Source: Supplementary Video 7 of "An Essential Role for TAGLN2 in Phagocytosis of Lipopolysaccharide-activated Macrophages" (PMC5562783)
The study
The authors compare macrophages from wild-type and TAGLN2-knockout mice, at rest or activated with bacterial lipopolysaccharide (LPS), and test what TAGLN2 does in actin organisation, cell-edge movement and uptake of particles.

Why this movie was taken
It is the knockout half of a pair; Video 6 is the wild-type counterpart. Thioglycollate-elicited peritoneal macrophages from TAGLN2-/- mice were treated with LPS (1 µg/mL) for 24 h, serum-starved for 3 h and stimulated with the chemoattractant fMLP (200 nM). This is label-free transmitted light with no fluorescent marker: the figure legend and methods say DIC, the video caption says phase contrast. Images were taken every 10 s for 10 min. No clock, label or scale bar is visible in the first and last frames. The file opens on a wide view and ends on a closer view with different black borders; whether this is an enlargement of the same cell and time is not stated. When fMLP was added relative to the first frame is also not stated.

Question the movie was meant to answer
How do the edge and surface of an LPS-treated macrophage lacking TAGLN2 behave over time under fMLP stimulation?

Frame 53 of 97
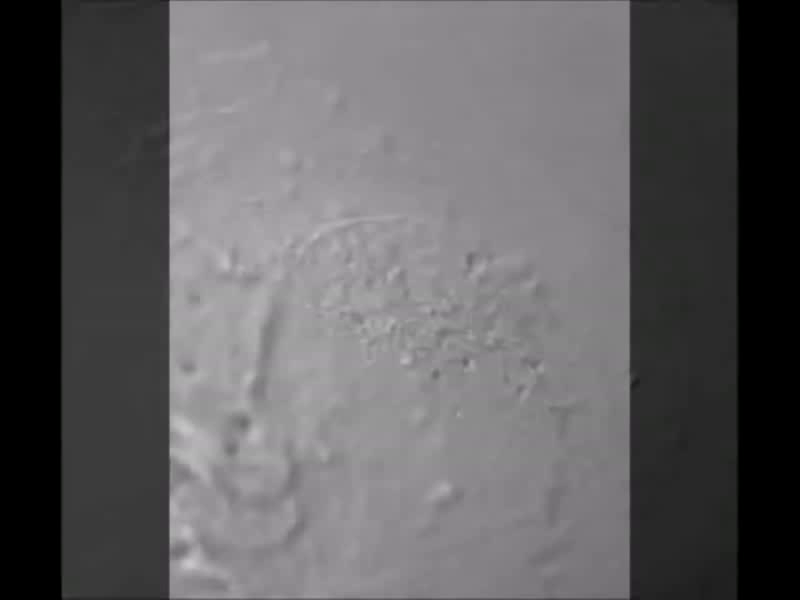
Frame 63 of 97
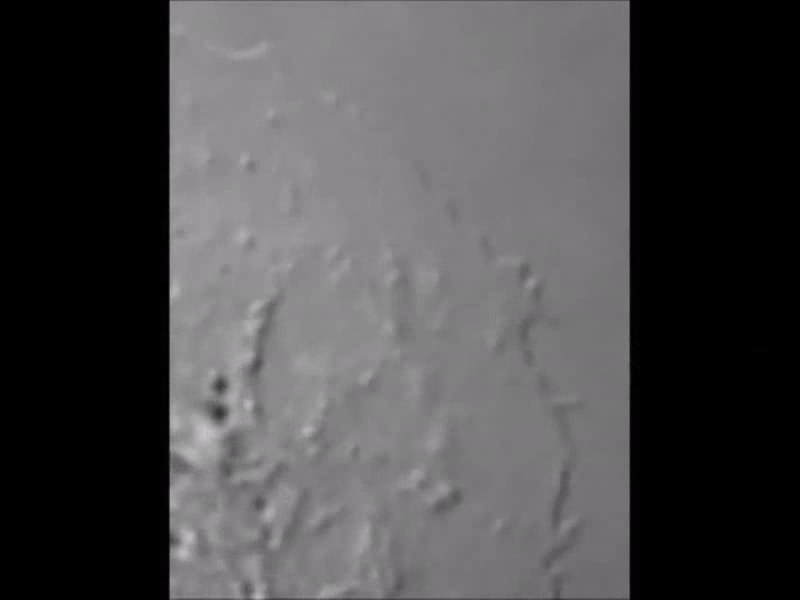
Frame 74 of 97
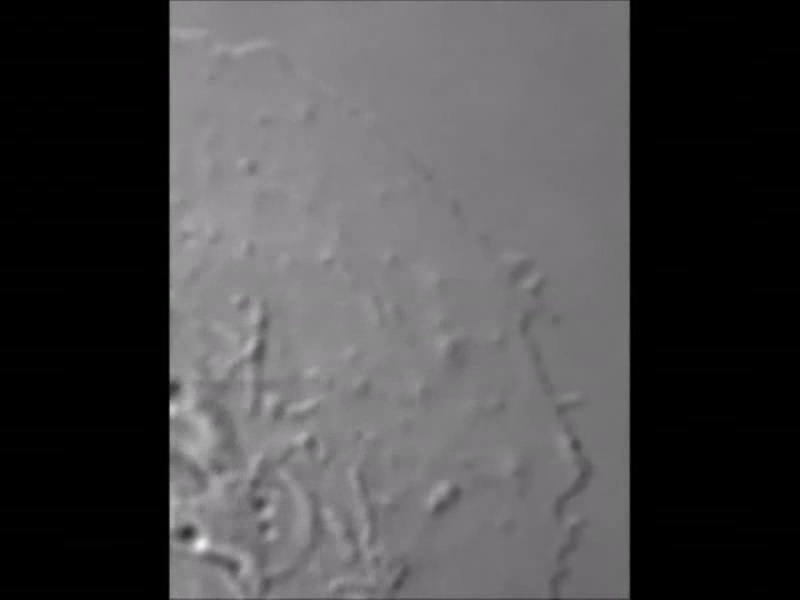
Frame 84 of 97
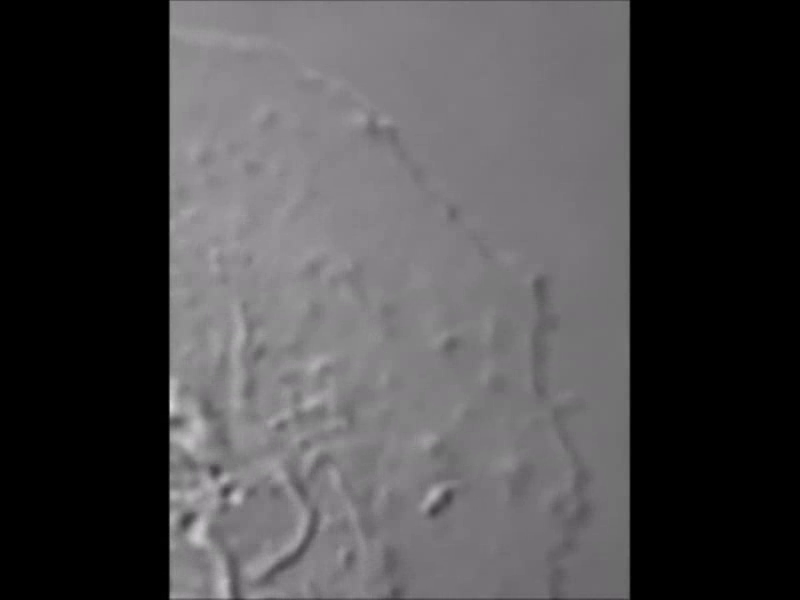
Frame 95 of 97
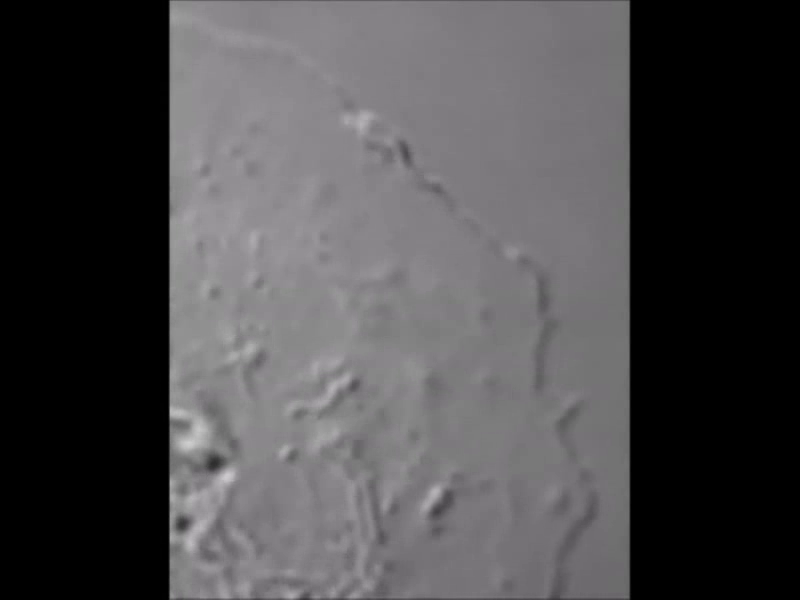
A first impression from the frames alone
One ridge repeatedly switches between a smooth straight state and a kinked or beaded state in nearly the same place. Seen: the ridge is straight at 53-55, zigzag at 57-61, knobbly at 63-64, smoother at 66, forked and beaded at 70-77, a single smooth line at 83-92 with a slight wave at 86, and a knobbly cluster at 95-97. It drifts only slightly toward the cell body. The notes describe each change separately, but together they look like repeated slackening and tightening of one structure. Inference: alternating contraction and relaxation could buckle and straighten an actin-supported fold, or an underlying bundle could hold it while membrane beads along it. Rebuilding of separate folds on a fixed template is an alternative. Whether this is periodic cannot be judged from so few cycles.

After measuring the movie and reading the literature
A macrophage surface fold bends, beads and straightens
In one macrophage, one thin fold went from straight to zigzag once, straightened, then became beaded and branched, smoothed, and broke up, which looks like ordinary ruffle remodelling, also seen in a wild-type cell, and is not shown to be rhythmic tightening and slackening.

A macrophage lacking TAGLN2 spreads a thin sheet around its organelle-rich centre. Just outside lies a narrow ridge, about 3 um long by the figure's scale bar. The first reader said it repeatedly switches between straight and kinked or beaded, perhaps through alternating contraction and relaxation.

That cause cannot be tested here: there is no actin, membrane or myosin label, and the length test for buckling failed. 'Repeatedly' is also too strong. One ridge in one cell shows one sideways kink with recovery, one beading and branching phase of different geometry, and one break-up. At 70-74 a second fold may have replaced the first.

The individual shapes are real. The close-up is a 2.2-fold enlargement of the same images as the wide view. This matters because frames 42-58 are a cross-fade; clean wide frames show the same straight-to-kinked change. The traced ridge is straight at 52-56 (0.8-1.5 pixels off a line), kinked at 57-61 (3.1-3.6), straight at 63-69, beaded and branched at about 71-79, wavy at 82-85, smooth at 87-91 and broken at 95-97, drifting about 0.7 um. Sharpness of nearby structures did not differ between straight and kinked frames; general sharpening overlaps the beading and may exaggerate it.

The likeliest reading is ordinary remodelling of a dorsal ruffle rooted at one site (about 65%), then rebuilding of successive folds there (about 20%), then an internal tubule or mitochondrion (about 10%). A neighbouring fold, faint and patchily traced, also stays put while changing. In the wild-type movie one fold went from irregular to straight to curved while staying near one place, so nothing points to the missing TAGLN2. Videos 3 and 4 were too coarse to help.

The paper uses this very cell in Figure 4b but shows another region and measures the edge; it reports fewer, localised ruffles and less F-actin in knockout cells and follows no single fold. Its electron micrographs, panel 4c, were not in the image available. Elsewhere, light-controlled Rac1 straightens dorsal ruffles when on, buckles them when off, and unfurls them again (PMC8042924), and macrophage ruffle tracks can span consecutive events (PMC8375126). What is left is one undescribed example of a known behaviour. Imaging F-actin and myosin every 2 s in many wild-type and knockout cells would decide whether one fold bends or several are rebuilt.

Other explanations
1. Successive folds rebuilt at one favoured site, about 20%. For: gap and new branch at 70-74; break-up at 95-97; macrophage ruffle tracks can span two or more events (PMC8375126). Against: no gap at 52-69 or 74-93.
2. Repeated myosin contraction and relaxation buckling one fold (first reader), about 5%. For: 1 kink with recovery. Against: only 1 of the 2 mid-sequence irregular episodes is a sideways kink; beading occurs on a nearly straight line; conserved contour length could not be tested because end points failed; no rhythm measurable.
3. Internal tubule or thread-like organelle, about 10%. For: worm-like width, beads, branch, nearness to organelles; collapsed cups can become Rab10 tubules in RAW264 cells (PMC8203412). Against: tangential course, broad slab-like start (wide 11-16), little transport.
4. Focus, cross-fade or compression as the full cause, under 5%. The cross-fade is excluded for the kink by the wide frames, focus by; sharpening may exaggerate the beads.

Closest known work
Nearest: PMC8042924 (opened, passages). RPE1 cells with light-controlled Rac1: ruffles are stiffer and straighter when on; buckle, split, recoil and fold when off; unfurl when turned on again; contour against end-to-end length measured. Same: reversible straight/buckled states of a dorsal sheet. Different: forced switching, another cell type, 3D. Left as new: only that one spontaneous example is seen in an LPS + fMLP-treated TAGLN2-null macrophage, including a beaded phase.
PMC8375126 (opened, passages): LPS or CSF-1 macrophages; ruffle tracks spanning consecutive events. Same: site reuse. Different: volumes, not straightness.
PMC8355319 (opened, passages): macrophage dorsal ruffles expand, collide or recede. Different: macropinosome closure.
PMC8203412 (opened, passages): cups becoming tubules; supports the organelle rival.
PMC6018151 (abstract only): buckling contractile actomyosin sheets in vitro.
PMC5562783 (source, opened).
Seven searches gave no paper with this exact sequence.

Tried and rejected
Two earlier tracers were discarded: a check was captured by a vesicle and branches; a check had a back-tracking error and missed the visible ridge. Reversal of bright/dark flank balance (-0.35 at 67 to +0.19 at 85; r = 0.94 between copies) was considered as the sheet leaning over, but a fixed speck and the cell edge drift with it (r = 0.46 and 0.47), so an optical cause is not excluded and it is dropped. Contour-to-end length as a buckling test failed: automatic end points (92-138 px in 53-69) merged with neighbours or hit the box limit. Edge correlations in a check are inflated by the picture border and unused. The wild-type vertical fold in a check (110-123) was not used: the fold enters the box only at 115 and focus is lost at 121. Periodicity not tested: too few events.

